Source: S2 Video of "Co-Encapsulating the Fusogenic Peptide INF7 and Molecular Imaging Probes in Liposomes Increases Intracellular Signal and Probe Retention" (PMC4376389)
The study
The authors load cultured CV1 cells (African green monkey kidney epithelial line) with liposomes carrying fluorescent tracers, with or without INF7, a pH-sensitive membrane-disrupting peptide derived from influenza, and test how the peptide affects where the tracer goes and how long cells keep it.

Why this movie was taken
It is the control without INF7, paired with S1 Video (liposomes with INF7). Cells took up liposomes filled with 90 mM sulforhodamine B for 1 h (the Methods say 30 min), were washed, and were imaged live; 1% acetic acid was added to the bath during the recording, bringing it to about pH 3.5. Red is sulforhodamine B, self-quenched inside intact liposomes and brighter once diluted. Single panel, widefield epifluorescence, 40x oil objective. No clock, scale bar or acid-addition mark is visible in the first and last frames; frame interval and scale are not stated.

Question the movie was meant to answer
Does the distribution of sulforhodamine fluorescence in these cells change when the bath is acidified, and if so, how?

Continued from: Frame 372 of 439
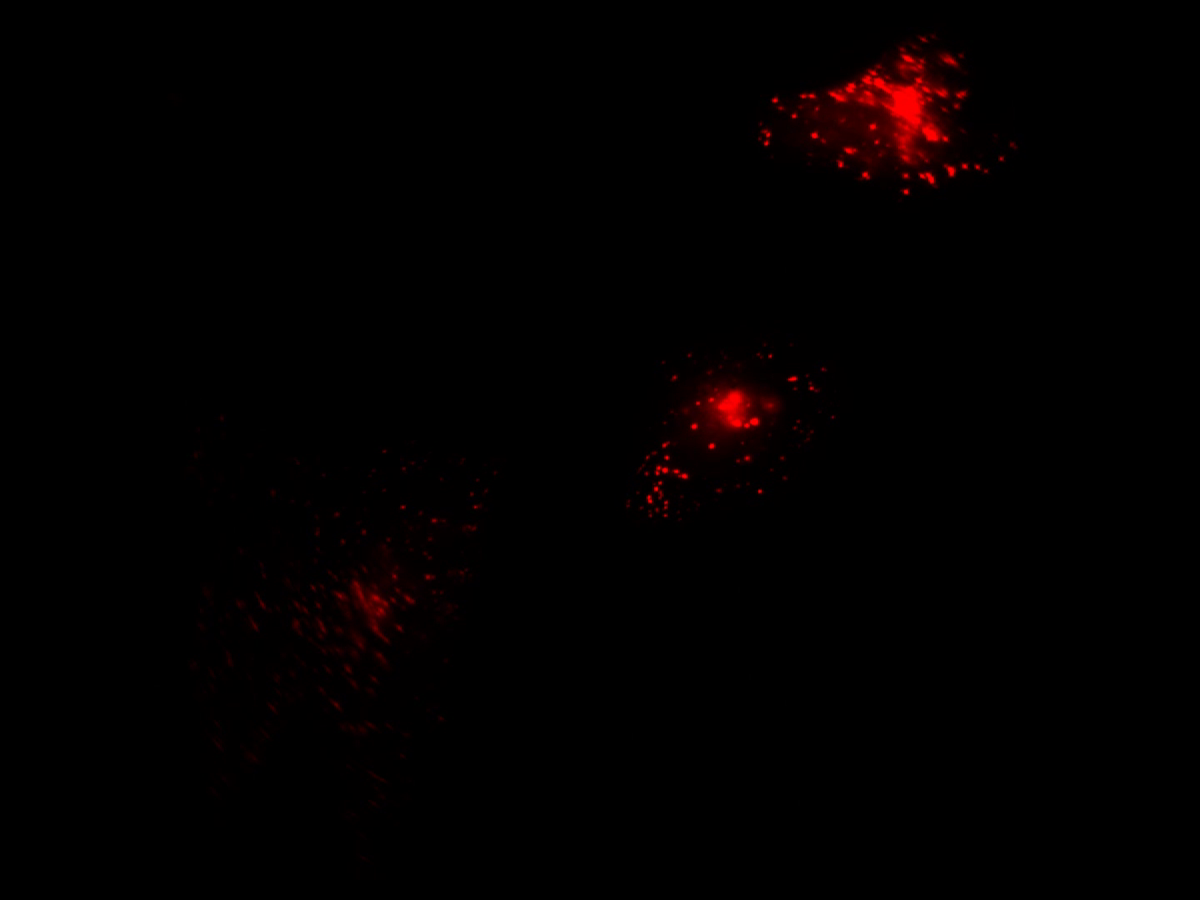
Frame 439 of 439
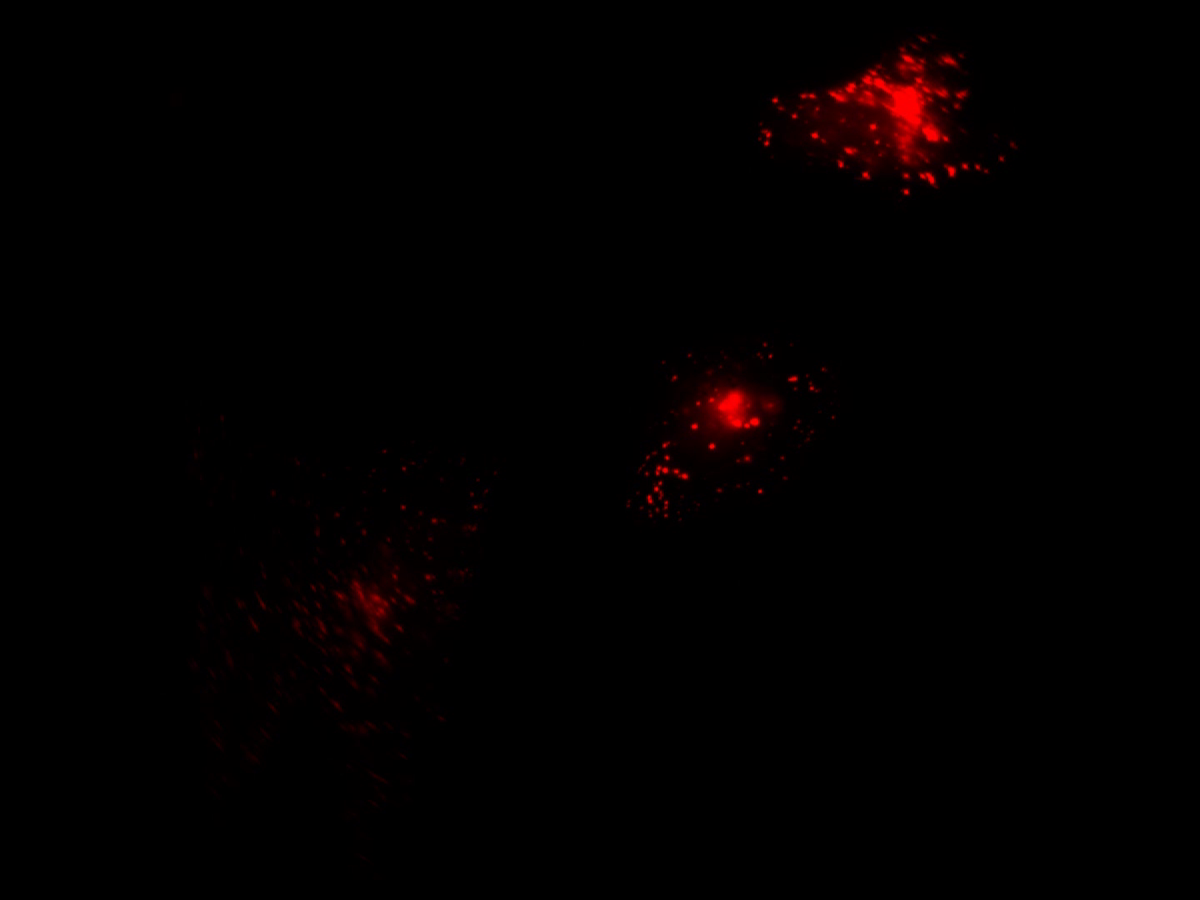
The CV1 cells end the recording with most sulforhodamine B still held in stationary endosomes and lysosomes. In the middle cell, the peripheral group, the compartments ringing the juxtanuclear cluster and the blurred spot beside it all match one for one, as does the upper cell's outlying row. The central haze neither grows nor spreads into an even cytosolic and nuclear signal, and no further compartment empties abruptly. Central puncta in the lower cell dim slightly, probably by photobleaching or focus.

So without INF7, acidification leaves the dye's distribution largely unchanged: vesicle movement stops, about ten of some 380 followed puncta lose their dye one by one, and diffuse signal ends higher than before the card, by nearly half near the centres of the upper and middle cells. Acid alone therefore does not broadly breach the endosomal membranes here, although it opens a few. Saturation and the unknown self-quenching state mean liposomes could still have leaked inside intact endosomes. Crediting INF7 with any release needs the paired movie, and these arrested cells may no longer be viable.

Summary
CV1 cells had endocytosed the liposomes and held sulforhodamine B in endosomes and lysosomes, as puncta out to the margins and a juxtanuclear cluster (frame 92). From frames 127 to 167, single vesicles shifted against fixed neighbours, probably carried by motors along microtubules. The "Acidify" card at frame 172 most likely marks the acetic acid addition; no clock converts frames to time.

At frame 193 the dye was still punctate and vesicles had moved only about as far as between two ordinary images. Movement then stopped abruptly, by about frame 201. Undissociated acetic acid probably entered and acidified the cytosol, impairing motors, ATP supply or tracks, or stiffening the cytoplasm. Diffuse signal around the clusters rose mostly before frame 215, then levelled off. From frame 233 to about 310, single compartments in all three cells lost their dye abruptly while their neighbours stayed: one in the upper cell at 233, one in the middle cell at 256, several in the lower cell between 251 and 274, one more in the upper cell at 269 and a small one in the middle cell at 310. A focus shift near frame 332 sharpened the margins and softened the centres. The arrested, mainly punctate pattern lasted to frame 439.

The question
After acidification, most sulforhodamine B stays where it was, in discrete compartments, and no cell fills evenly through cytosol and nucleus. Compare frames 167 and 193 with 247, 302 and 439. A small part does move: about ten of some 380 followed puncta empty one by one, and the larger losses in the upper and middle cells coincide with a 3–5% rise in that cell's diffuse signal, as expected if dye enters the cytosol. The earlier, broader haze could be early leakage, dequenching or defocus.

The movie answers clearly for large-scale endosomal escape, which is absent. It answers only partly for small leaks and for liposomes opening inside intact endosomes, because the clusters saturate and the quenching state is unknown. Bath pH is not shown; the card and the arrest support acid exposure. In the paired INF7 movie, the diffuse signal of the brighter cells grows about two- to threefold and roughly 70% of puncta lose at least half their contrast within about 100 frames of the card, against about 6% here. The contrast supports INF7 as the cause of widespread release, from one movie of each kind.

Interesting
1. Vesicle transport stops almost at once after the card while compartments keep their dye. Acid may stall motors, deplete ATP or partly fix the cytoplasm; in yeast, cytosolic acidification alone immobilises particles (PMC4850707). I am confident of the arrest, but not of its cause. Tests: a cytosolic pH sensor, HCl at the same pH, washout, and viability, ATP and microtubule markers.

2. After a delay, single compartments empty within one or two images while neighbours persist, and they do not return when focus changes. Some endosomes or lysosomes may be more fragile, perhaps from stage or liposome load. Confidence in real emptying is moderate to high, but the cause is open and no dequenching flash was seen. Tests: fast confocal stacks with galectin-3 to report ruptured membranes and Rab5, Rab7 or LAMP1 to stage them.

3. The lower cell is much dimmer than the other two throughout, yet shows most of the abrupt losses. It may have taken up fewer liposomes, or hold more of its dye self-quenched; its losses may simply be easier to see without saturation. The difference is clear; its cause is open. Tests: a non-quenching lipid label for uptake, lifetime imaging for quenching, and final detergent lysis for total dye.

